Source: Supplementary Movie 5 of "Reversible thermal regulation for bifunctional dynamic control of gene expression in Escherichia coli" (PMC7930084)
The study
The authors build a temperature-responsive gene circuit in Escherichia coli, based on the heat-sensitive repressor CI857 and the repressor PhlF, and use it to control chosen genes by changing the culture temperature. In the version used here (TM-switch, constructs 145+221, strain JM109SGL), the outputs are the cell skeleton gene mreB (low-temperature output) and the cell division gene ftsZ (high-temperature output).

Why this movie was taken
It collects the original images used to measure cell lengths in cultures grown at a constant 35 °C; companion movies show 30 and 33 °C. The caption describes 10 randomly selected images with at least 150 cells in total, so it is a series of stills, not a time course. Cells were grown 12 h in LB. Single grey panel, no fluorescent marker; methods say bright-field, 100x oil lens, though the figure legend says confocal. The scale bar printed in the frames is 10 µm (the caption says 2 µm). No clock.

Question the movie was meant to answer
What shapes and lengths do these cells have when grown at 35 °C?

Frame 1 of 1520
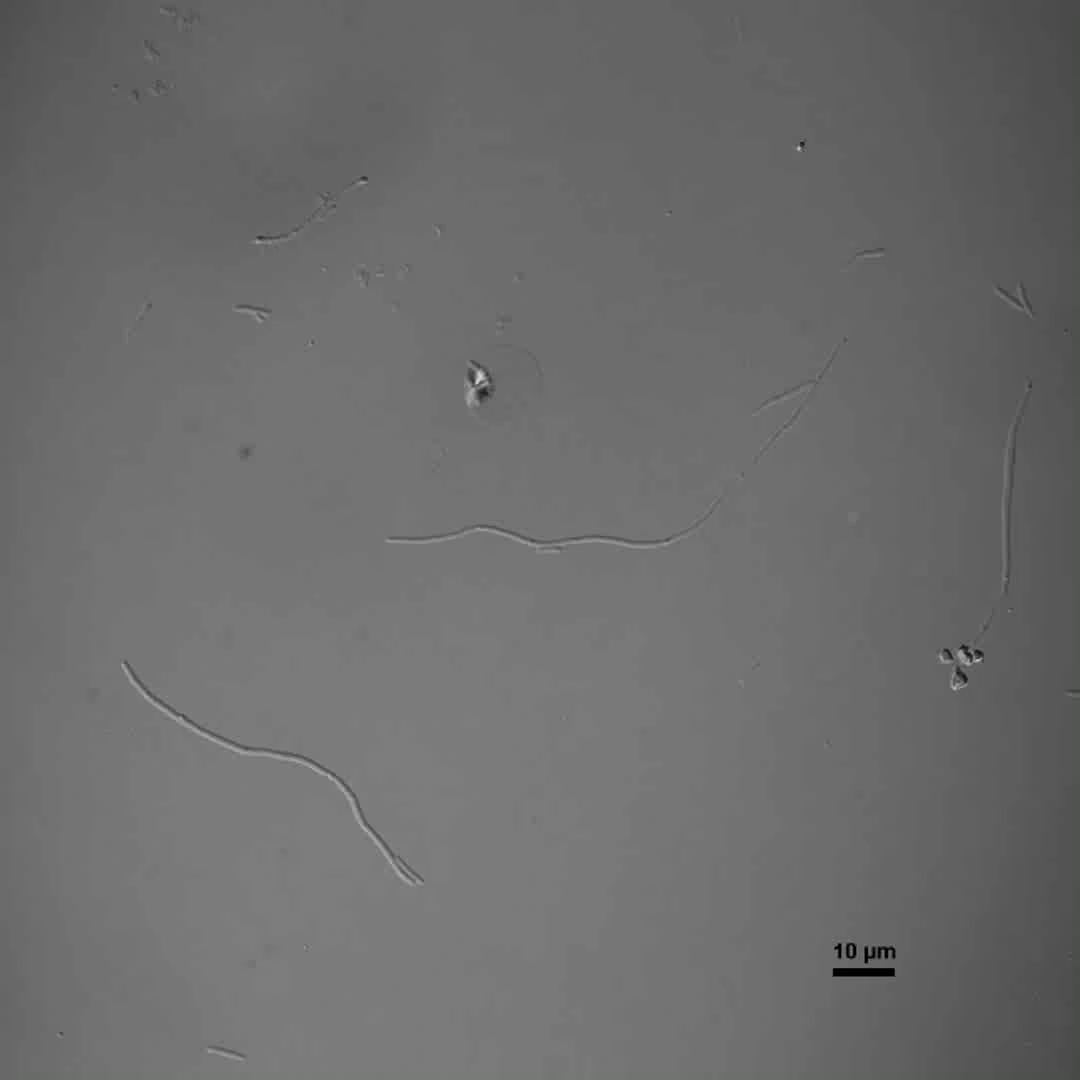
These E. coli normally keep a constant rod shape by balancing elongation against division. MreB filaments guide cell-wall synthesis along the sides, while FtsZ assembles a midcell ring that recruits the septum-building machinery. The engineered circuit shifts this balance: as warming inactivates the repressor CI857, output should move from mreB toward ftsZ. In other work, excess MreB inhibits division and gives long cells. FtsZ acts in both directions: a 2- to 7-fold excess adds divisions and gives minicells, but still more FtsZ, or too little, gives filaments (PMC9628754). The stills ask where a 35 °C culture settles after 12 h.

In this first field, division has not kept pace with growth in many cells. Short rods of about 4–6 µm share the field with cells of about 8, 11 and 21 µm and with sinuous filaments of roughly 60 and, if its faint tail belongs to the same cell, 90 µm. The filaments are about as wide as the rods and show no clear constrictions, so their side walls kept extending without completed septa. Cell width of around 1 µm supports the printed 10 µm bar over the caption's 2 µm.

The mixed lengths probably reflect uneven circuit output between cells, but stress-induced filamentation is also possible, and this single field cannot give the population's distribution.

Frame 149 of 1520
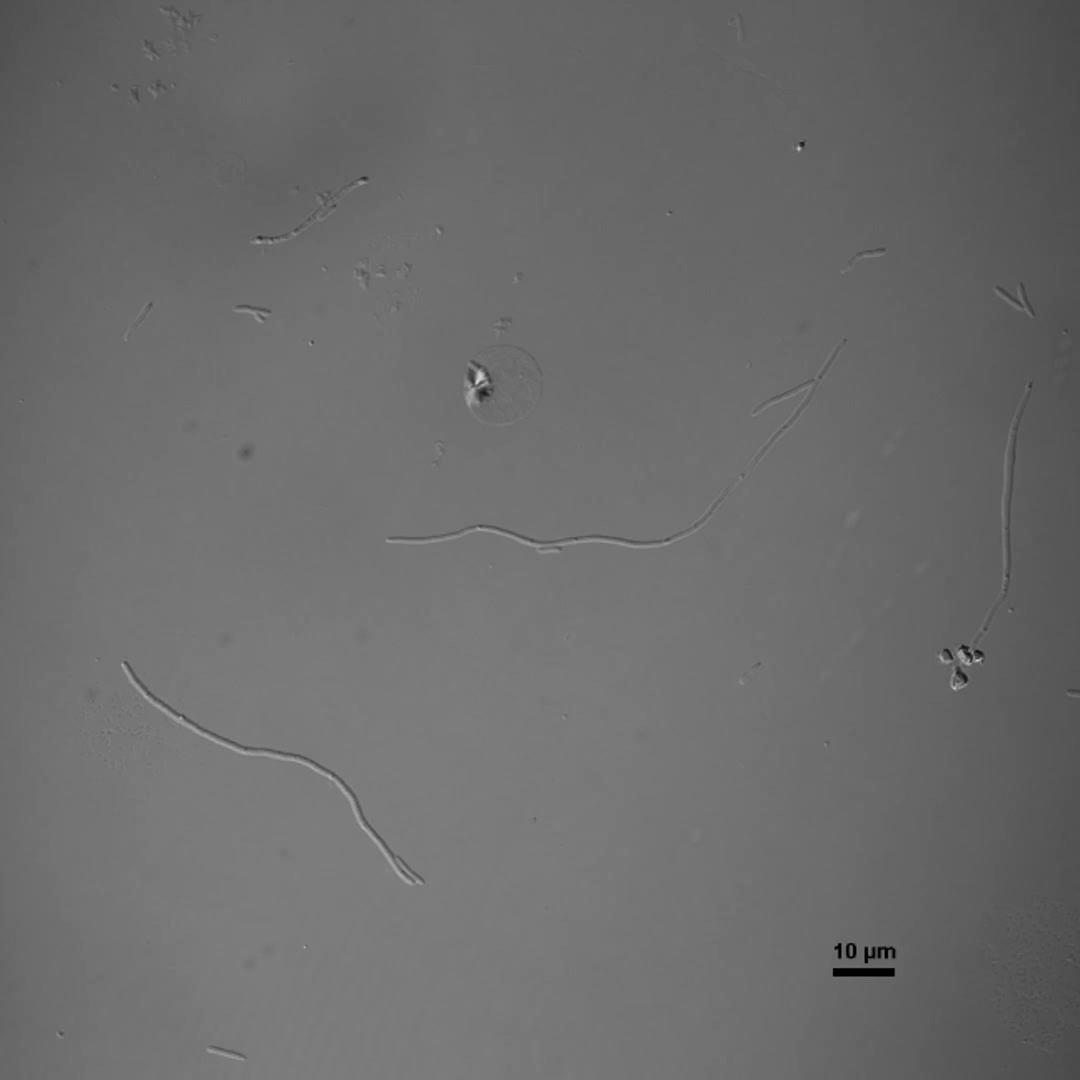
The cells neither grew nor divided here, because this is still the same photograph: every rod and filament keeps its position, bends and length. The faint cell parts only become clearer as the video encoding sharpens, so this is not regrowth.

The clearer view shows the tail of the longest filament as a continuous rod that is no narrower than its body. It fades where the filament turns along the direction in which this shaded contrast is weakest, so the cell need not have lost cytoplasm there. The whole structure spans about 90 µm, and the filament beside the debris cluster also continues through its faint end, to roughly 45 µm. Side-wall synthesis therefore kept a fairly even diameter over many normal cell lengths.

Small dark spots interrupt the longest filament in places. They could be septa, which would make it a chain of shorter cells, or inclusions or surface particles. Without a membrane or FtsZ label, I cannot tell whether division failed to start or the daughters failed to separate.

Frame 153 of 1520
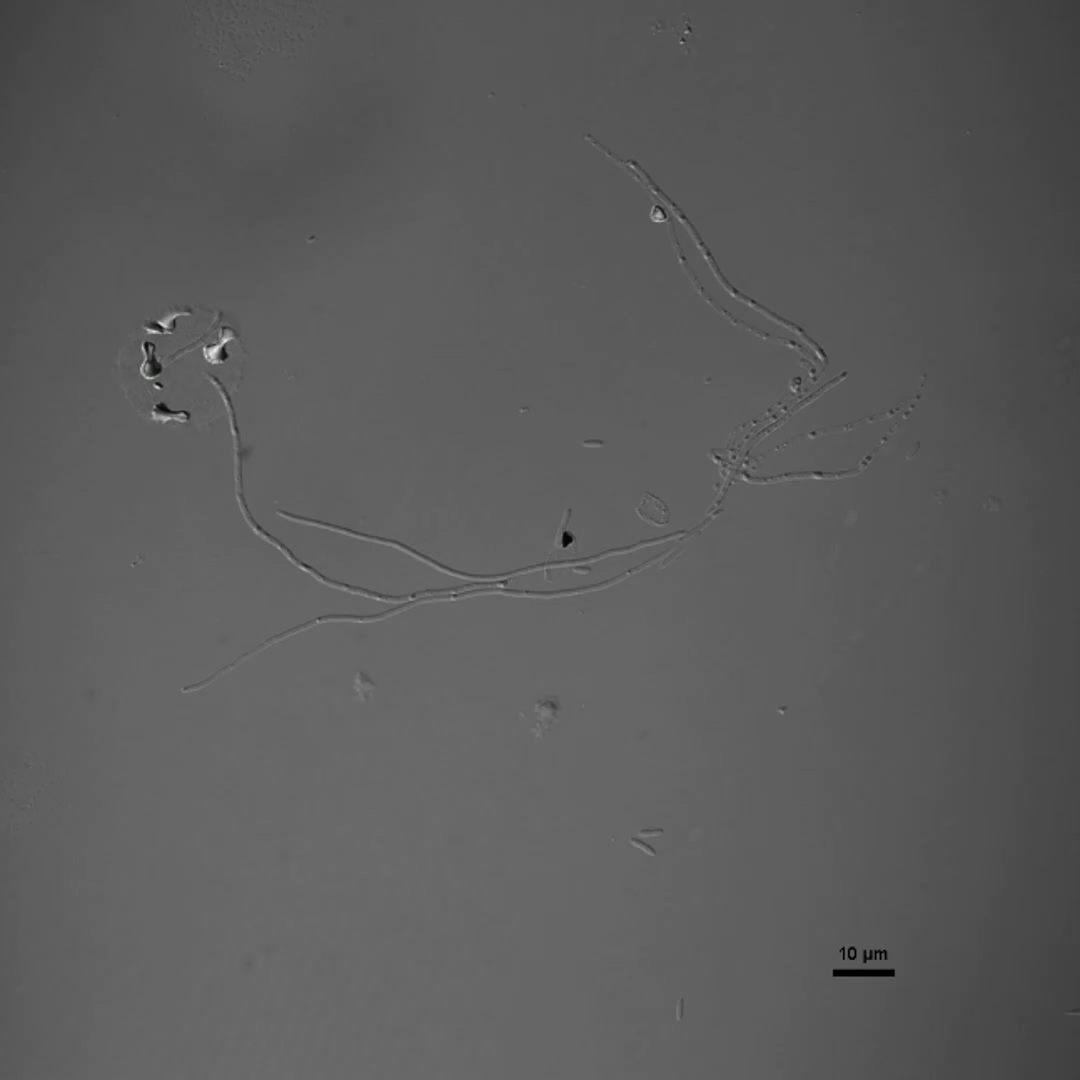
These are different cells from the same 35 °C culture, so the jump shows variation between cells, not growth. Side-wall elongation has again outrun completed separation: three filaments extend roughly 65, 70 and 90 µm at nearly constant width, spotted ones beyond the bundle trace for about 35–45 µm, and the few separate rods are only about 3–4 µm long. Such spread at one temperature fits uneven circuit output or plasmid content, but could also reflect stress in a subset.

Some filaments seem to be failing. Where the bundle fans out, an apparently solid filament continues into a faint track studded with granules, and neighbouring tracks are little more than rows of granules. These segments have probably lost cytoplasm, leaving condensed remnants or protein inclusions, though drying on the slide could do this too. Because the granules persist where the cell body has faded, at least some of the spots in filaments here look more like inclusions than septa; the spots in the first field's longest filament remain unresolved.

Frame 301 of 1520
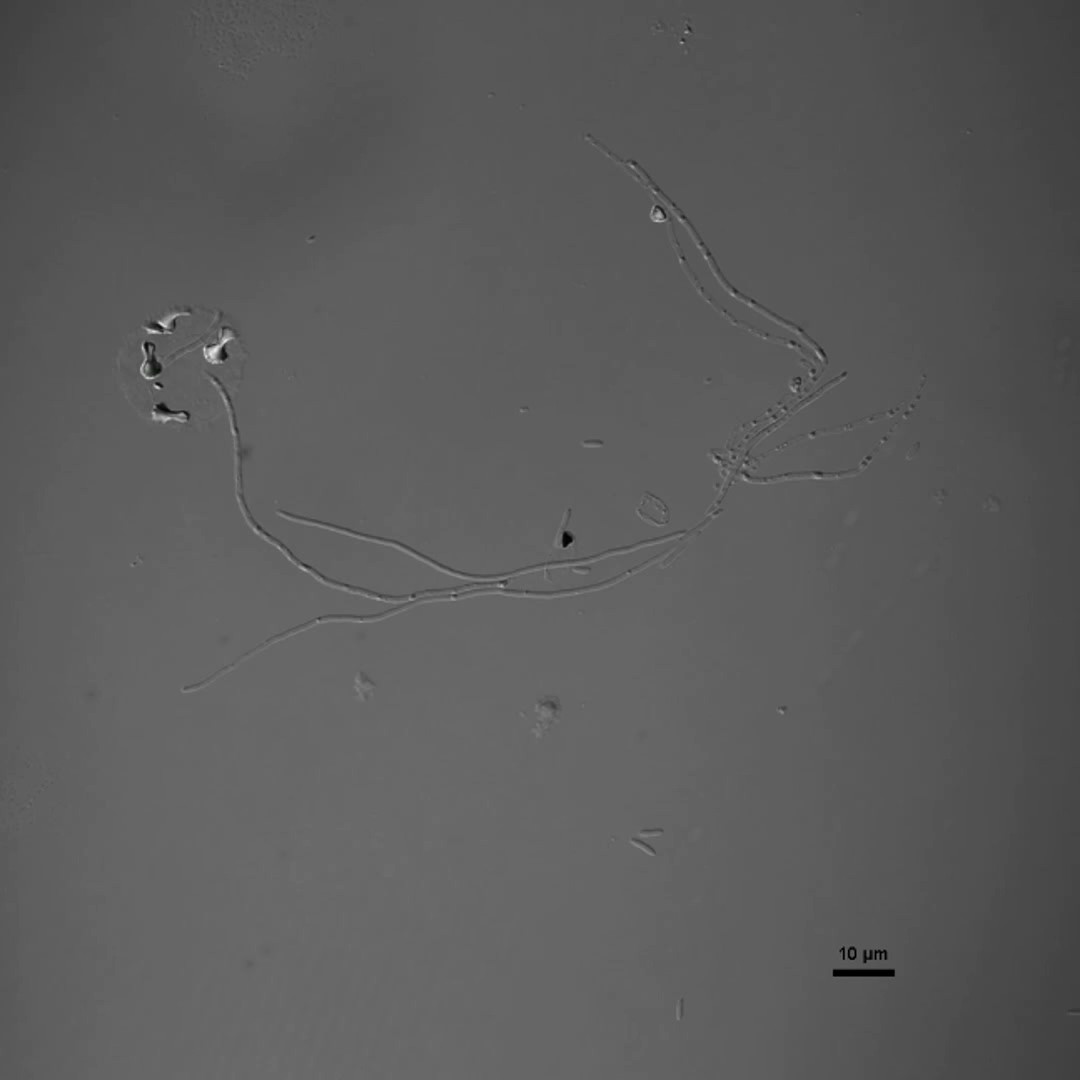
No cell grew, divided or lysed over this stretch, because it is still the same photograph: every filament, rod and granule row keeps its place. The granular tracks therefore show an end state, and these frames cannot tell us whether the cells emptied in culture or on the slide.

The failing filament in the fan may offer a clue about division. Its solid part, about 19 µm long, gives way to a row of granules abruptly, at a bend of roughly 50°. If one cytoplasm ran the whole length, a breach would be expected to drain or collapse all of it, so a cross-wall at the bend may have sealed off the intact part. That would mean FtsZ-driven septation had succeeded at least once there, with the daughters staying attached. The evidence is weak: the row turns into the direction where even intact cells lose contrast, although a solid neighbour lying nearly the same way stays clearer. Two cells lying end to end, or local shrinkage of the cytoplasm during drying, could also look the same. Where the long filaments run together, their individual ends are uncertain, so their lengths are approximate.

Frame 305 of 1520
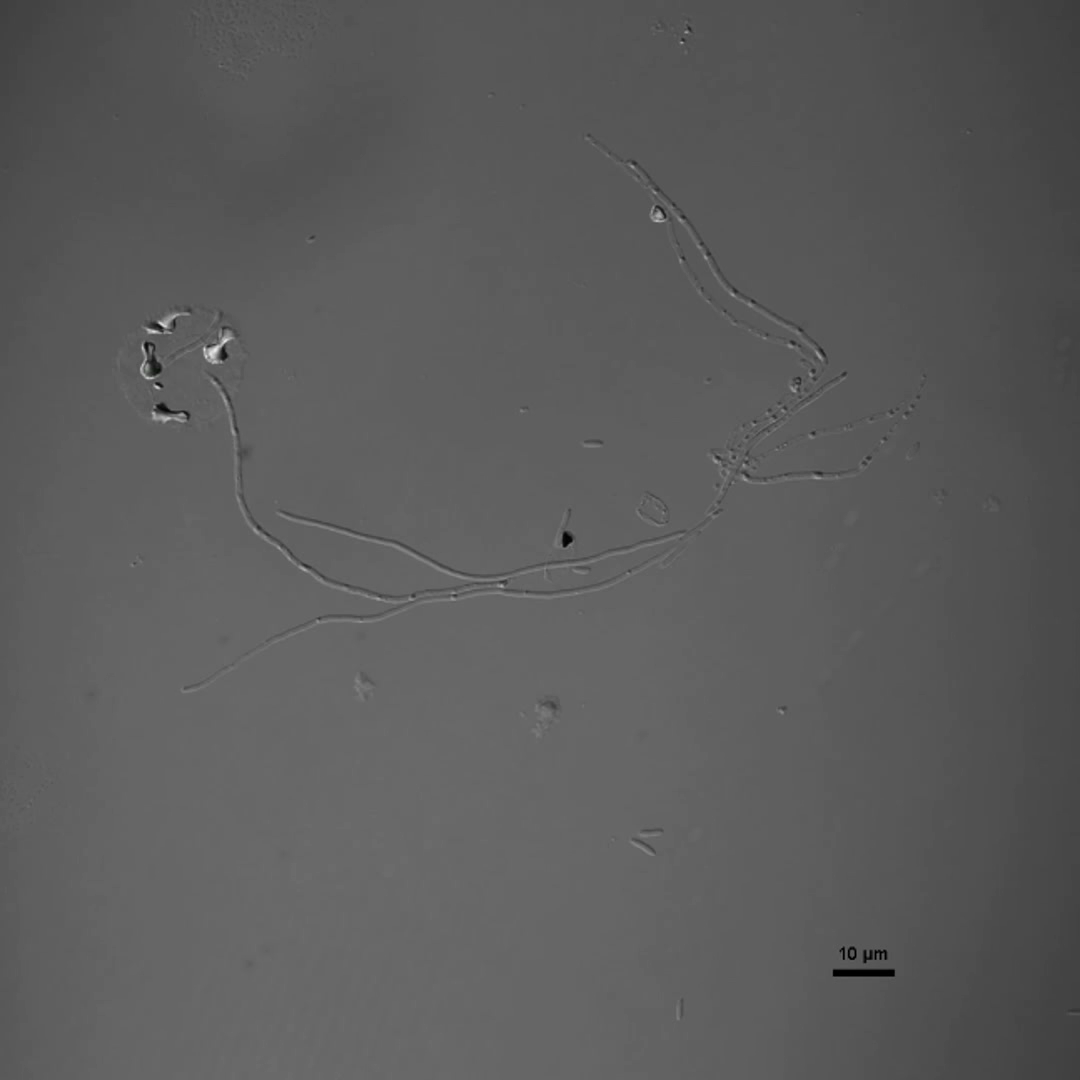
No cell grew, divided or emptied here. This is still the same photograph, and every filament, rod and granule row matches the previous view, so the frames add no information about rates.

The filaments do differ from one another in a way that bears on division. One, roughly 70 µm long with both ends apparently visible, is smooth along its length, with no dark spots or constrictions. It is the best candidate here for a single undivided cell, in which side-wall synthesis continued while septation was blocked or never began. Its neighbours carry scattered spots, one of them at a sharp bend. A bend could mark a joint between attached daughters, but an inclusion beside a curve would look the same. The long cells may therefore include both undivided filaments and chains, which would need a membrane or FtsZ label to separate.

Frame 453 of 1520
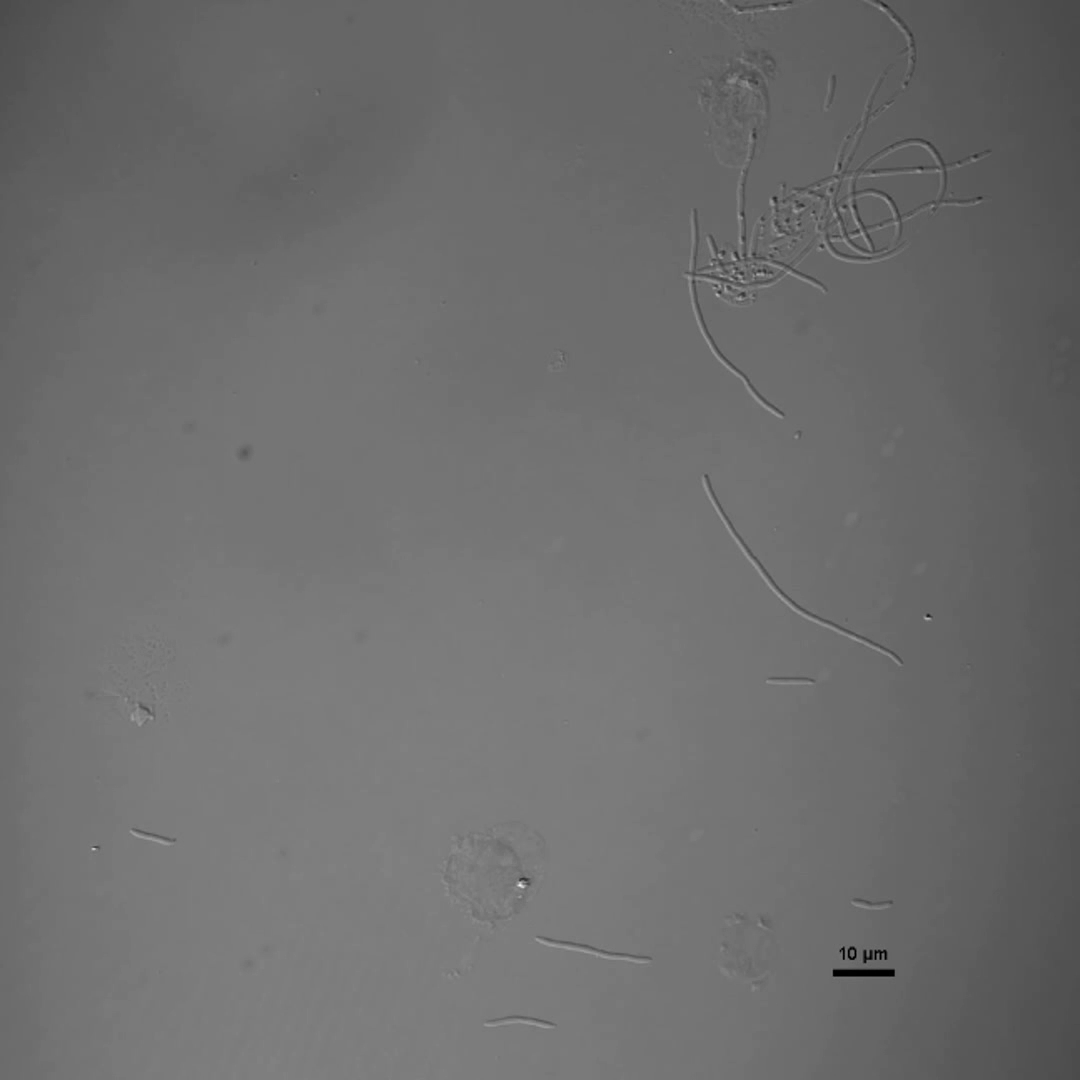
This third field holds different cells from the 35 °C culture, and they show that division falls behind elongation by degrees. Separate cells measure about 6, 7, 8, 12 and 19 µm, and two long filaments reach roughly 38 and 46 µm. These intermediates, like the 8–21 µm cells of the first field, argue against two distinct cell states. A continuous spread would fit division being delayed to different extents, probably through cell-to-cell variation in circuit output, although filaments dividing into unequal pieces could also produce it.

The 46 µm filament lies alone with both ends visible, is smooth and shows no obvious constriction, so it joins the earlier candidates for a single undivided cell. In the tangle, filaments curve into broad loops without kinking, so the long walls are flexible. Dense granules there again sit among intact filaments, probably the remains of collapsed neighbours. Once this field appears nothing changes, so it gives no rate of growth, division or lysis.

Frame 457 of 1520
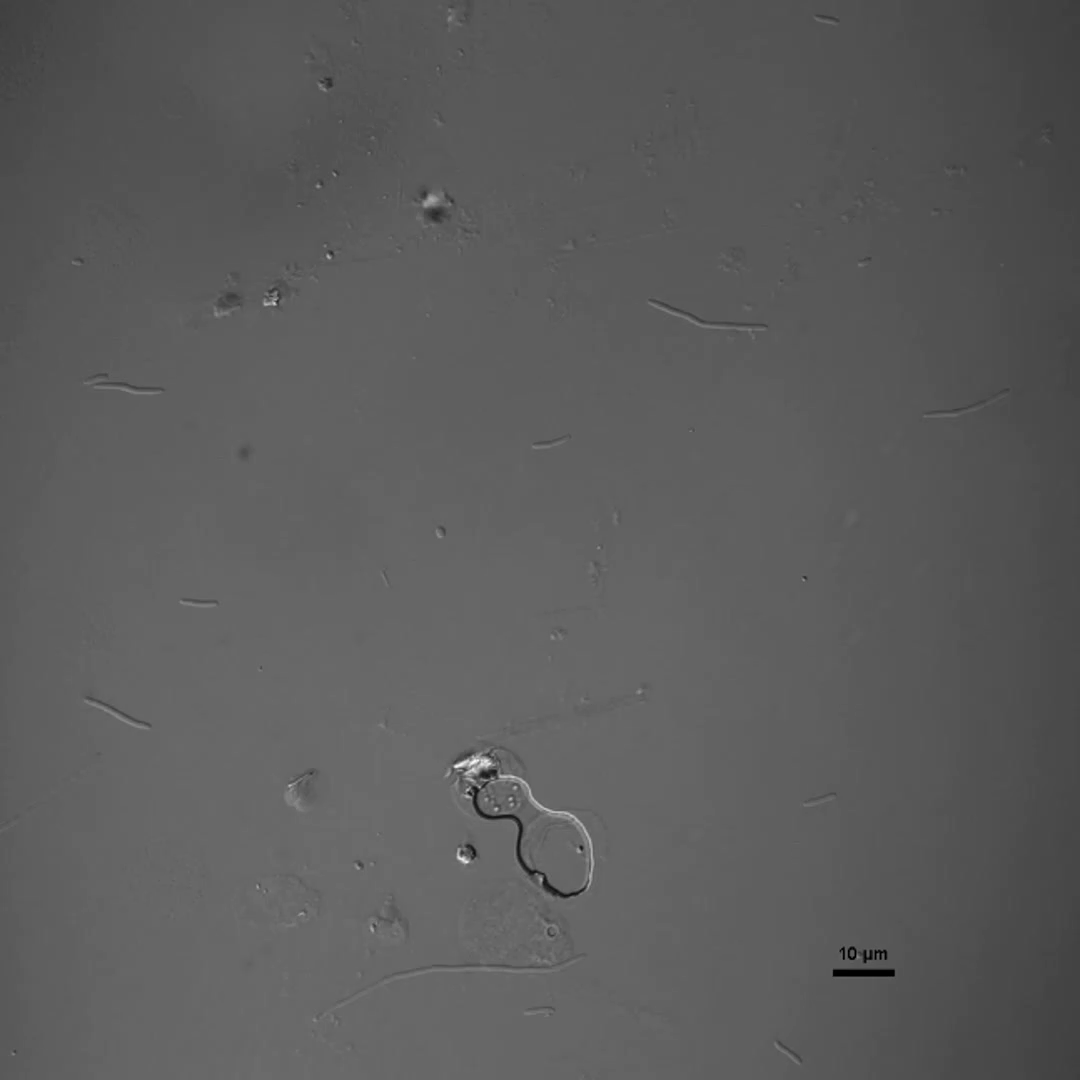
These are different cells from the 35 °C culture, and in this field most have kept division much closer to pace with elongation. About half a dozen rods measure 4–6 µm, several others reach roughly 11–20 µm, and only one clear filament, about 47 µm long, lies near the lower debris. This again favours a graded delay in division over two separate cell states. It also suggests that fields containing tangles overrepresent the longest cells, perhaps because filaments entangle and stay together, though one field is a small sample.

The 20 µm cell bends sharply partway along, and a cell of about 14 µm bends more gently. Either could be a pair of daughters still joined at a septum, but a bent single cell would look the same.

Short and long cells alike keep a narrow, rod-like width, so MreB-guided wall synthesis is probably still sufficient; in other work, losing MreB makes E. coli round. The large lobed outline is probably a trapped droplet or bubble, not a swollen cell.

